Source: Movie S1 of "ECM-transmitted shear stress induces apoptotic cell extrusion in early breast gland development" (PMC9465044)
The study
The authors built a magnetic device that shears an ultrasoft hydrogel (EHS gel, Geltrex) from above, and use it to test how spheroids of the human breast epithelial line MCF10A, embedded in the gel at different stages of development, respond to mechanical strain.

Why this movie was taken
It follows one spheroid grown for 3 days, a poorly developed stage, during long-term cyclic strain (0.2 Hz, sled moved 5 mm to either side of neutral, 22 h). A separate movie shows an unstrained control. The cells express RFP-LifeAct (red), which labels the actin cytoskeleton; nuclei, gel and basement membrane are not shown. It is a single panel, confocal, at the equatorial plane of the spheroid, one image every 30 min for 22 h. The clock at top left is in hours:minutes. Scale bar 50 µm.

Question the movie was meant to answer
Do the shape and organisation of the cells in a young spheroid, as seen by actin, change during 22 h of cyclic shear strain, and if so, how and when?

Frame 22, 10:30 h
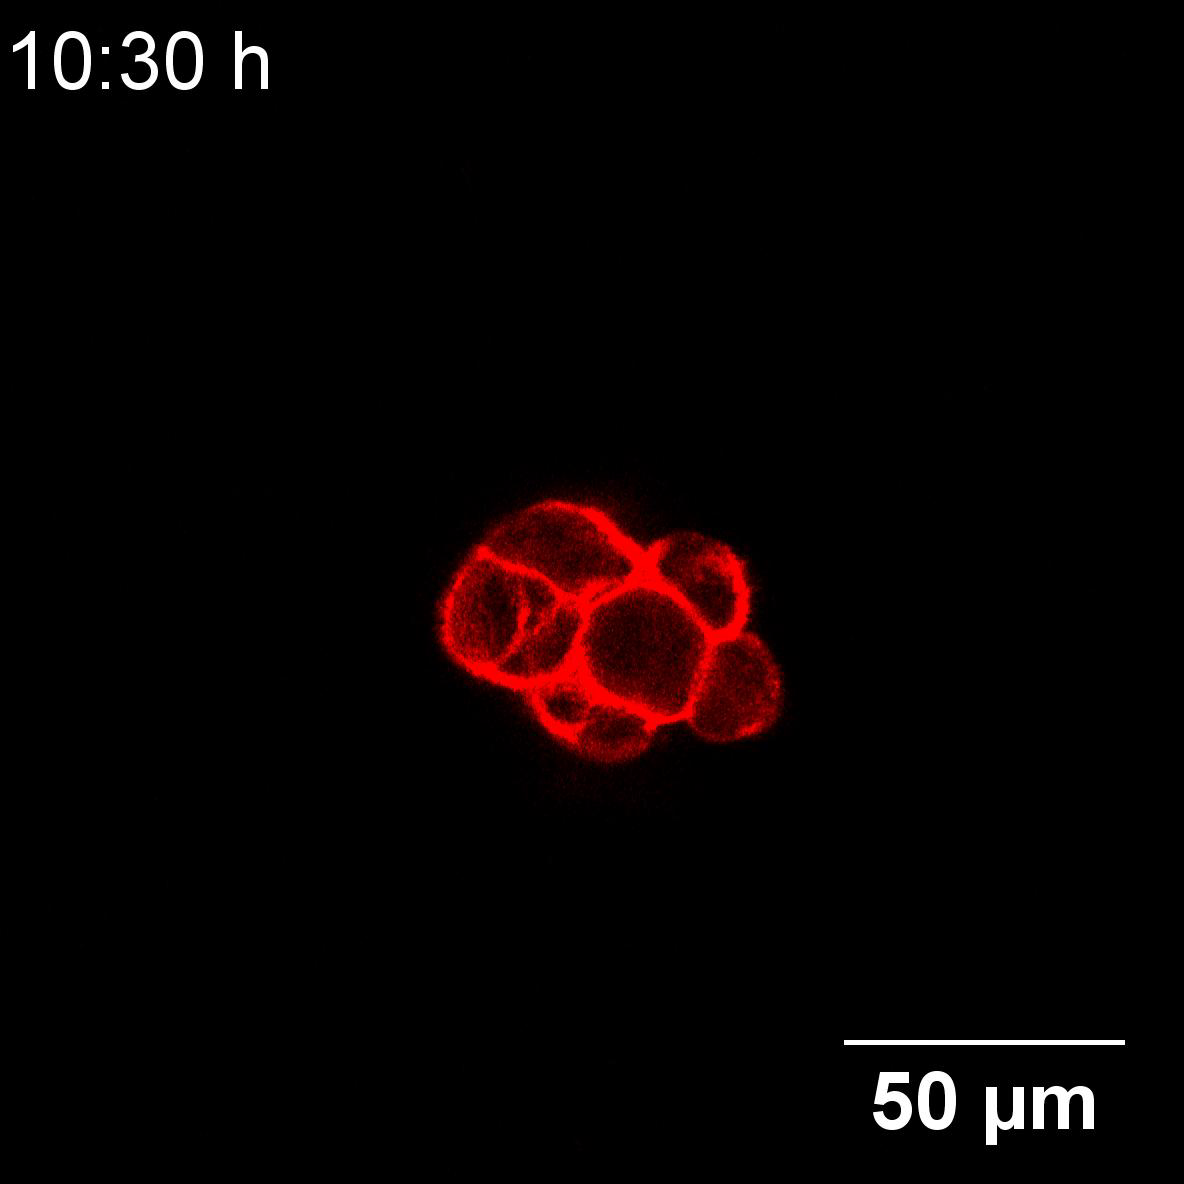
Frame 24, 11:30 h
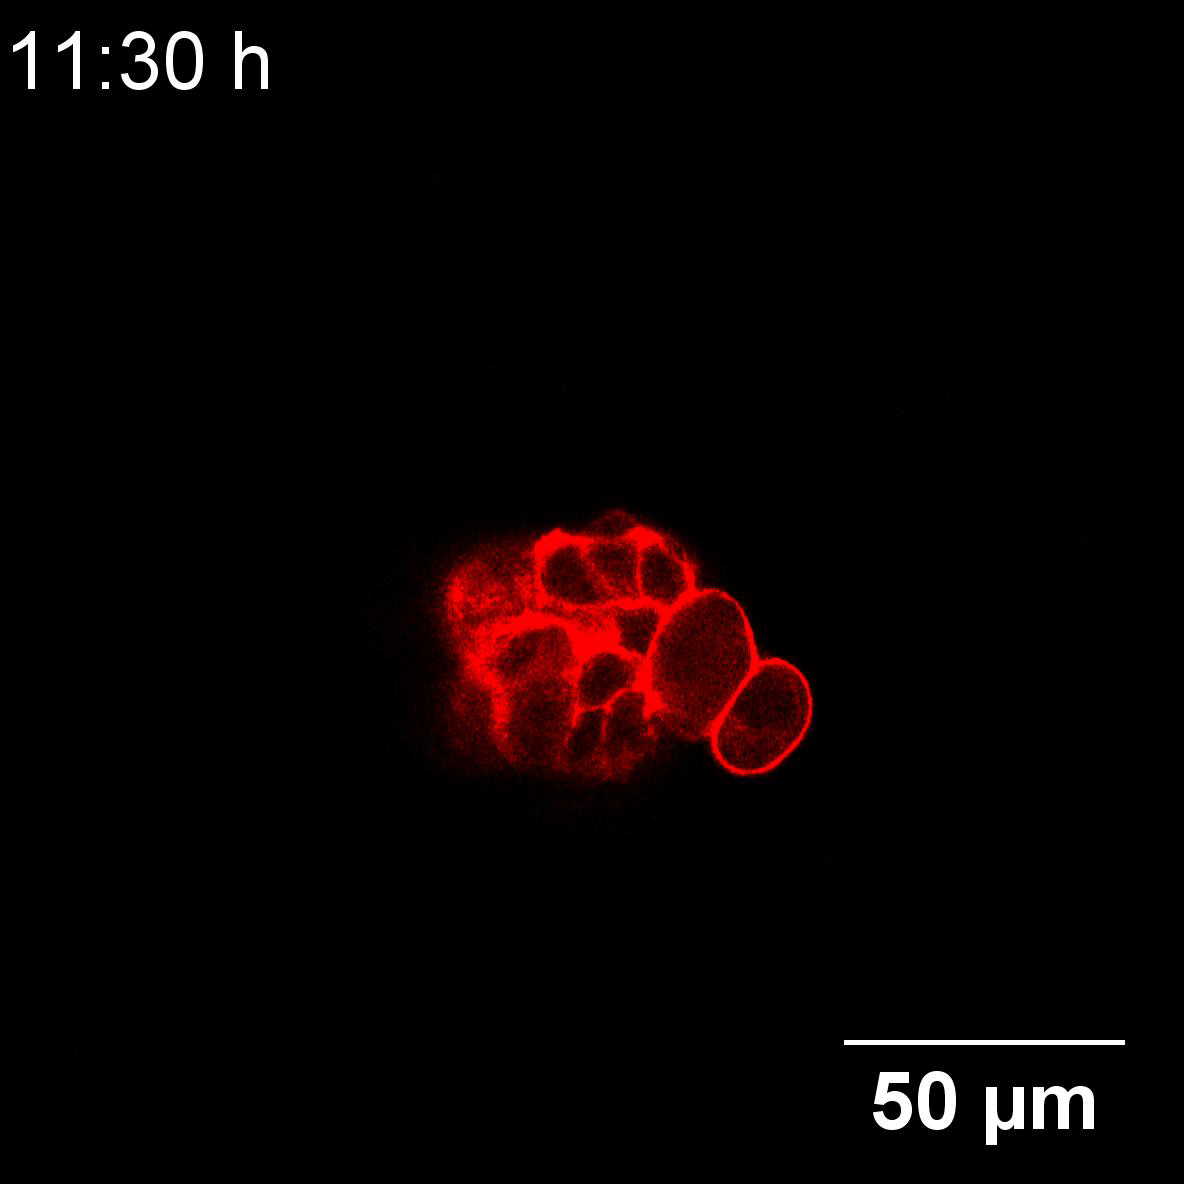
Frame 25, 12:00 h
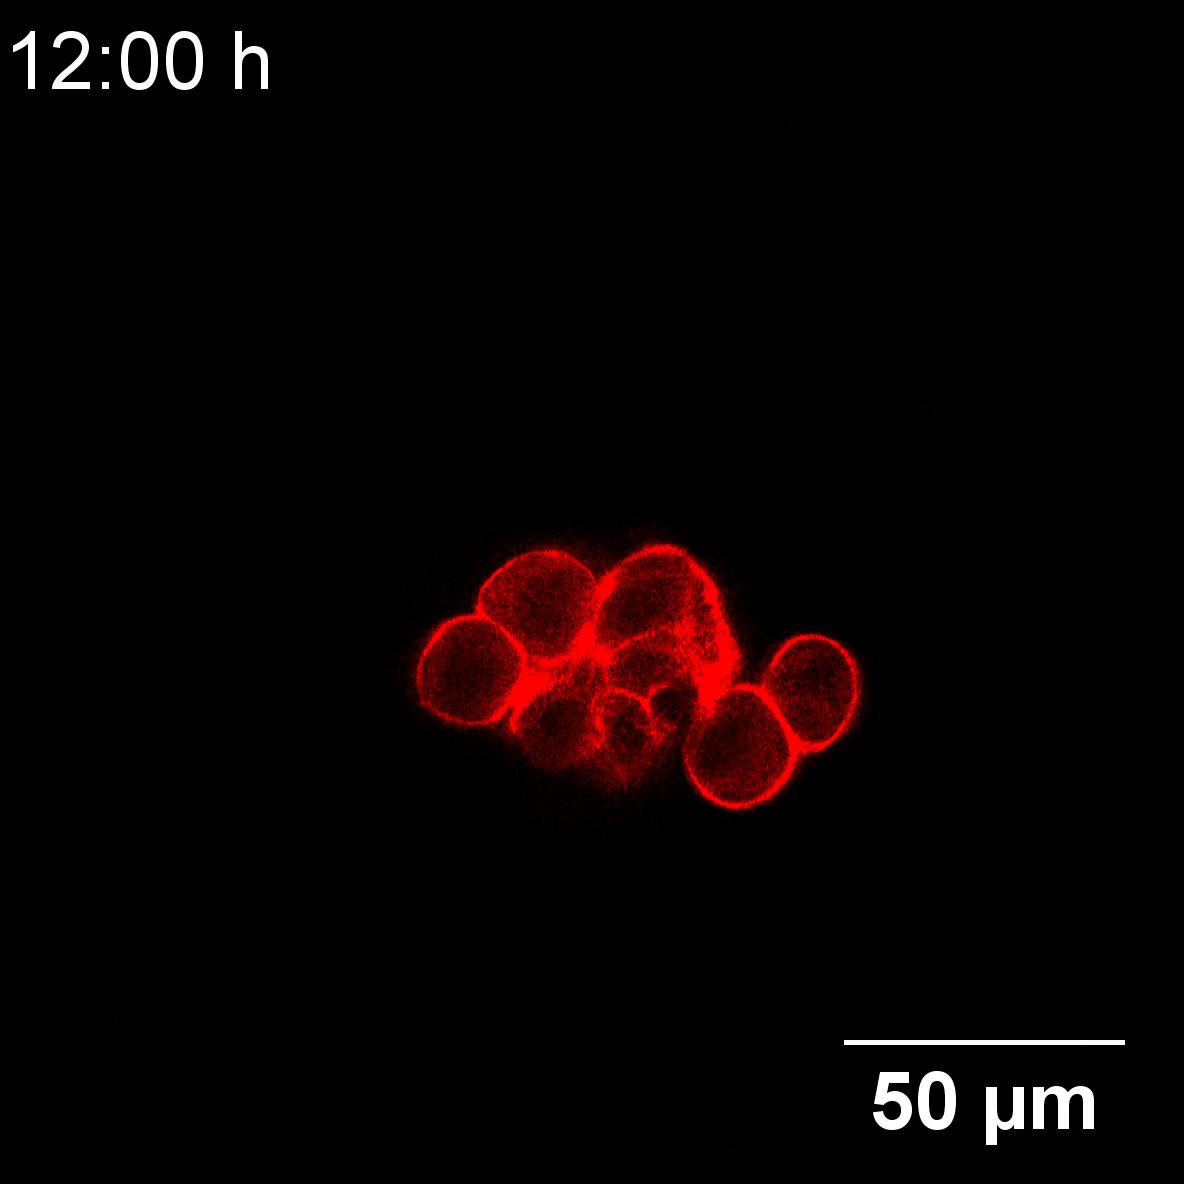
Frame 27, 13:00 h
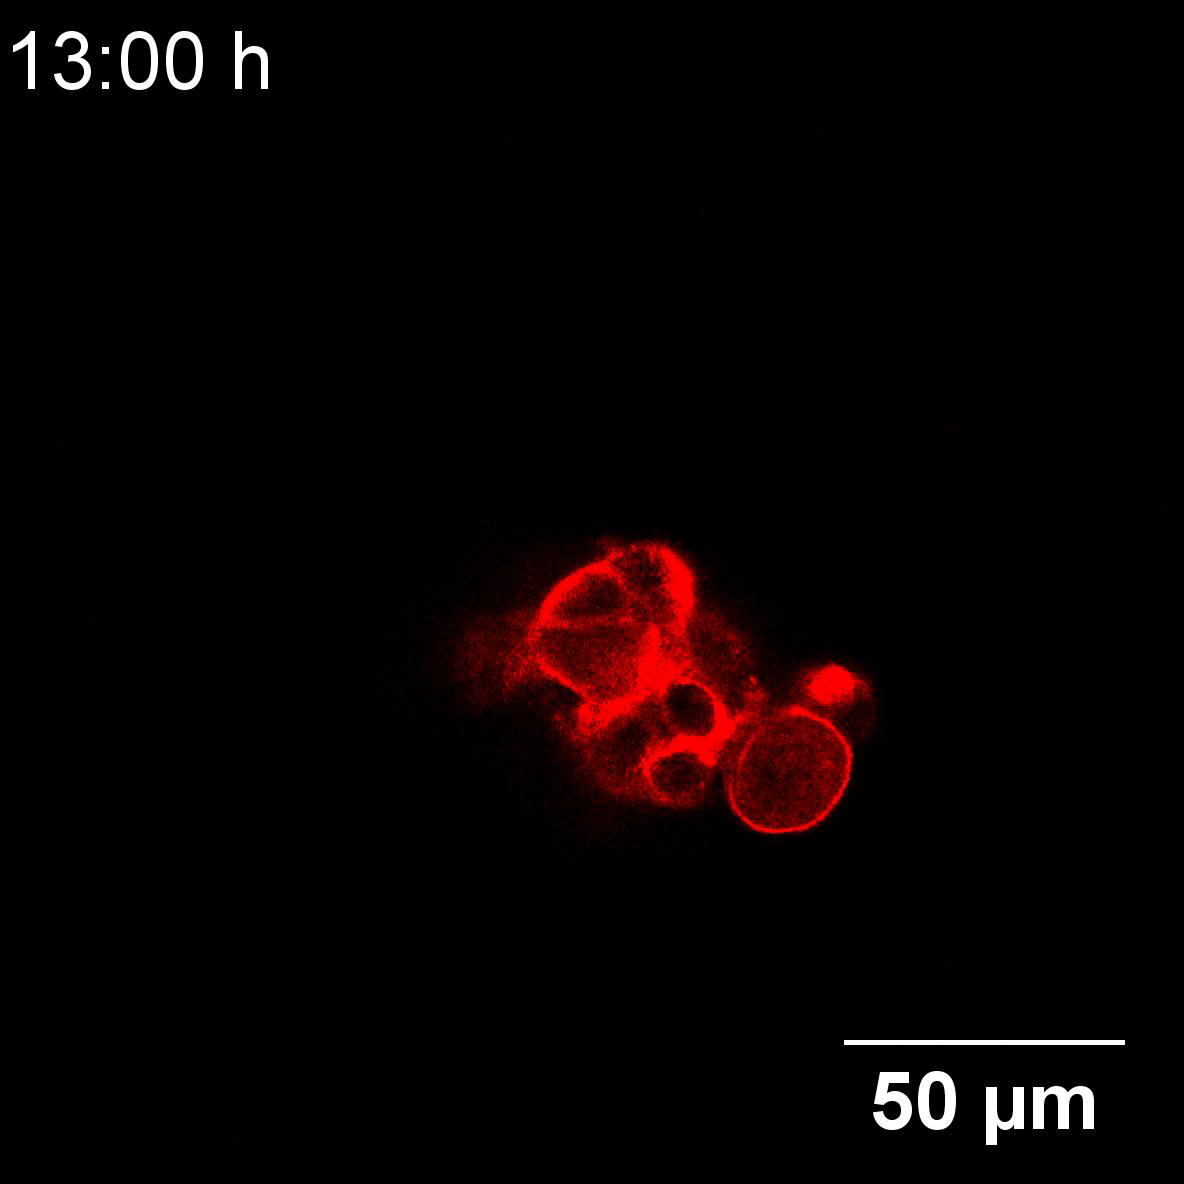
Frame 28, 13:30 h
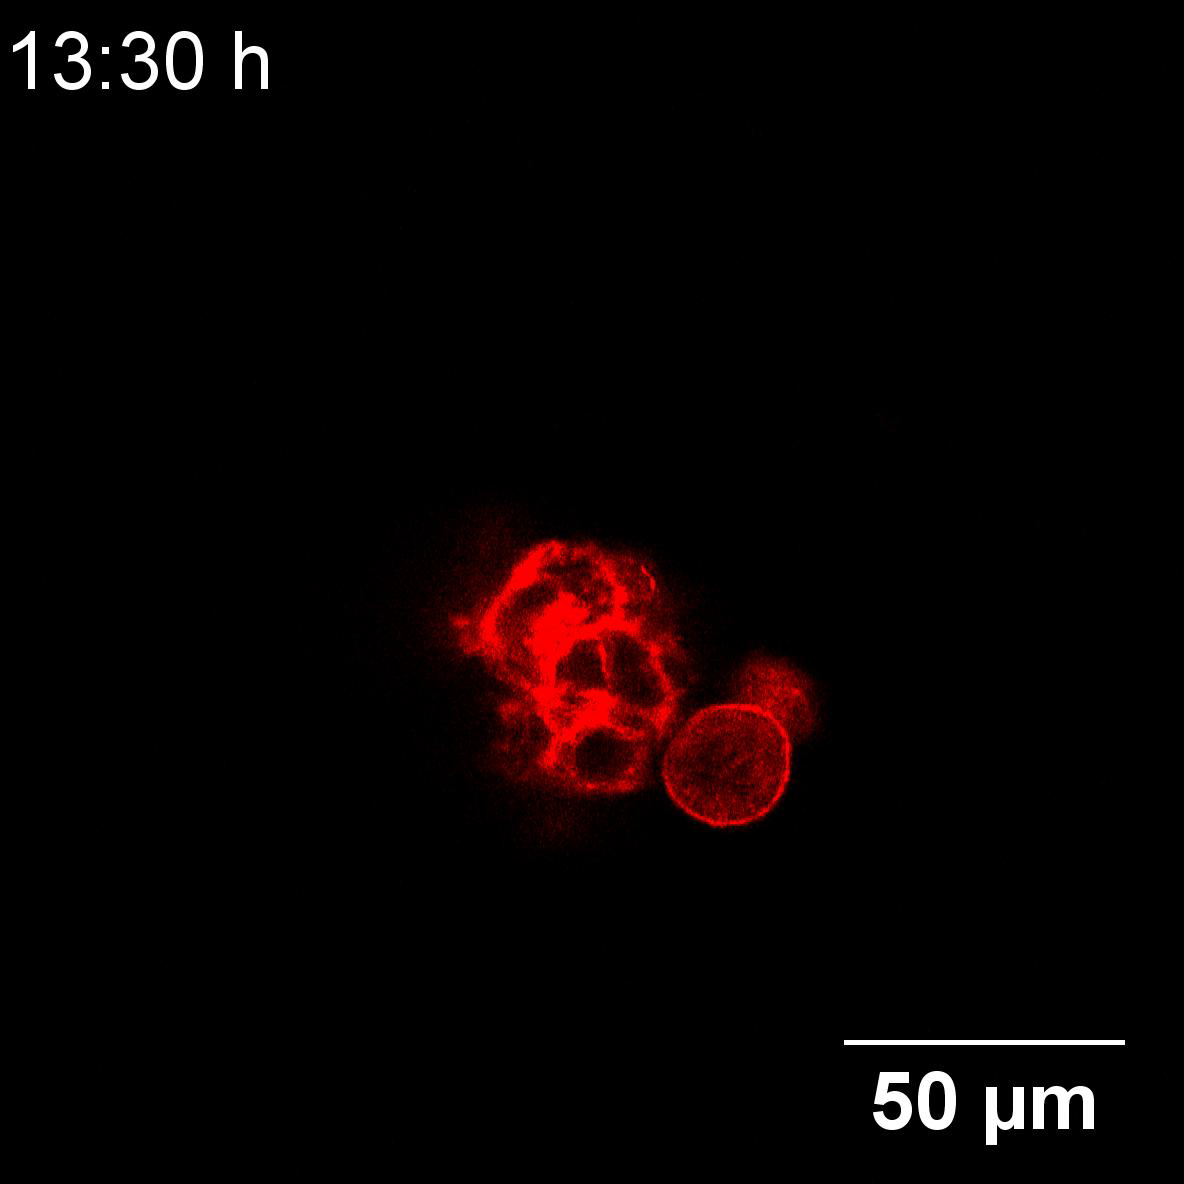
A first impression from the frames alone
The cell that leaves appears to start in the middle of the cluster, not at its rim. At 10:30–11:00 a polygonal cell about 22–25 µm across sits among several neighbours. At 11:30 a similarly large cell is an oval with free surface on both sides. By 13:00 it is a circle on a faint contact, and at 14:00 a gap separates it from the core. If this is one cell, an inner cell worked its way outward and left intact. In MCF10A acini, inner cells without matrix contact are known to die in place and help clear the lumen. Outward exit of an inner cell would be a different fate, perhaps set by contractile neighbours and weak gel confinement. Continuity is inferred from size and position; a tilt could have swapped cells.

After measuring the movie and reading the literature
Departing cell may have looked central in slice
In one strained young breast-cell cluster, a large cell near the middle of one optical slice is followed half an hour later by a similar large cell bulging at the rim, which then leaves, but slices taken 30 minutes apart cannot show that it is the same cell or that it was ever truly enclosed.

This rests on one cell in one movie, and the test that most matters, contact with gel in three dimensions, cannot be run: there is one optical plane every 30 min.

The reader noticed that the larger of two cells shed by a strained young spheroid seems to begin in the middle. What is seen: at 10:30 and 11:00 one cell has about twice the section area of any other (438, 433 µm²; next 201, 224) and lies at 0.26–0.36 of the cluster radius. At 11:30 a large oval cell bulges on the exit side beside a smaller outer cell. It rounds, keeps roughly 320–380 µm² to 13:30 and is separated by a gap at 14:00. The exit is real.

The link between the two is weaker. At 11:00 to 11:30 the internal pattern matches no better than frames 5 h apart (0.22; null median 0.23), and the big cell overlaps no single successor (best IoU 0.26; 0.82 one step earlier). This is weak evidence against identity, since 15 of 44 strained pairs fail the same test. For identity, profiles above 400 µm² occur in only 2 of 45 frames, none of that size remains in the core, and the smaller neighbour is kept. I put the same cell at about 70%.

Nor was it clearly inside. It comes within 1–2 µm of background at a notch, though only in 1 and 3 of 36 directions, and one cell covers it on the exit side. The profile itself enters the slice in one interval (197 to 438 µm²). In the unstrained control, where no cell leaves in 44 readable frames, 4 of 8 linked cells that look enclosed show a free edge in the next frame. In the strained movie such changes are rarer (5 of 93 links, either direction). Looking enclosed in one slice therefore does not establish an inner cell.

The best account is extrusion of a cell already touching gel, central only in section (about 57%); a swap takes 25%, a truly inner cell 13%. Contractile neighbours, weak confinement and strain as causes were not tested.

The source paper reports rounding within the cluster and exit of single or paired cells, and Fig. 6A shows these frames with the central cell unmarked. Extruded cells later die. Outward extrusion of mammary cells is known elsewhere; inner MCF10A cells are usually cleared by apoptosis. What would be new is only the inner start, and it is unproven. Frequent 3D imaging with nuclei and basement membrane would decide it.

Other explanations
1. A truly inner cell without gel contact moved outward and left (the reader's reading): about 13%. For: centre at 0.26–0.36 of the radius, similar size (427–460 then 368 µm²), a smaller outer neighbour kept across frames 22, 23, 24. Against: near-contact at a notch, no z data, one unlinked 30-min step.

2. Cell swap: another large cell rounded up at the rim by frame 24: about 25%. For: texture match at chance and IoU 0.26 across 23–24; 14–20% drop in area; other round profiles appear at left in one interval. Against: profiles above 400 µm² occur in only 2 of 45 frames, so a second large cell on the same side is a coincidence; no profile of that size remains in the core in frames 24–26; the weak test misses 15 of 44 pairs.

3. Neighbours round off and peel away, exposing a cell that hardly moves: overlaps with the main account and is not separable here. For: round cells on both sides at 12:00. Against: a gap follows by 14:00.

4. Mitotic rounding explains the large round shape: part of the remaining 5%. Against: no division is seen in it from frame 24 to 34.

5. Artefact creates the departure: rejected; frames 24–29 are progressive and the paper shows the exit.

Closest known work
Nearest: PMC9465044 (opened, source paper): same spheroid and same exit of two cells; start position not traced. Left as new: only the suggestion that one of them began inside, which is unproven.
PMC6030118 (opened): recounts budding of mitotic cells from 3D acini and cysts, and occasional dissemination of dying cells seen while studying MCF10A spheroids and MDCK cysts; tests basal extrusion with centrosome defects. Same: outward loss of cells. Different: no strain; inner-cell origin not described in the passages read.
PMC6707221 (opened): luminal mouse mammary cells lacking E-cadherin extrude outward to the basal lamina. Same: inward-lying mammary cells go outward. Different: gene loss, in vivo, bilayered duct.
PMC7349681 (opened): review of apical and basal extrusion; cites aPKCi-driven basal extrusion of luminal mammary cells (that paper not opened).
PMC3689819 (opened): inner cells of MCF10A acini are cleared by apoptosis, the contrasting fate.
PMC3972096 (opened): mentions rotational movement during acinus formation, and cells detaching and rejoining during duct formation. PMC8394122 (opened): its reference list cites rotation of mammary acini (Wang 2013, not opened). PMC11558136: search listing only.

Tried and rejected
Texture registration as proof of identity: fails at 23–24 but also misses 15 of 44 strained pairs, so it neither proves nor refutes identity. Automatic ellipse fits failed in frames 25–27 and 29 and were replaced by overlaid hand outlines. Watershed splits some cells, so its areas from frame 24 on are too small. Enclosure in the slice as a mark of strain: no difference (21 of 45 and 19 of 44). Tracing the cell before 10:30: no profile above 276 µm² in frames 20–21. A check stopped on control frame 30 (no segmentable spheroid at the threshold), and a check ran out of memory on the control; both were rerun.

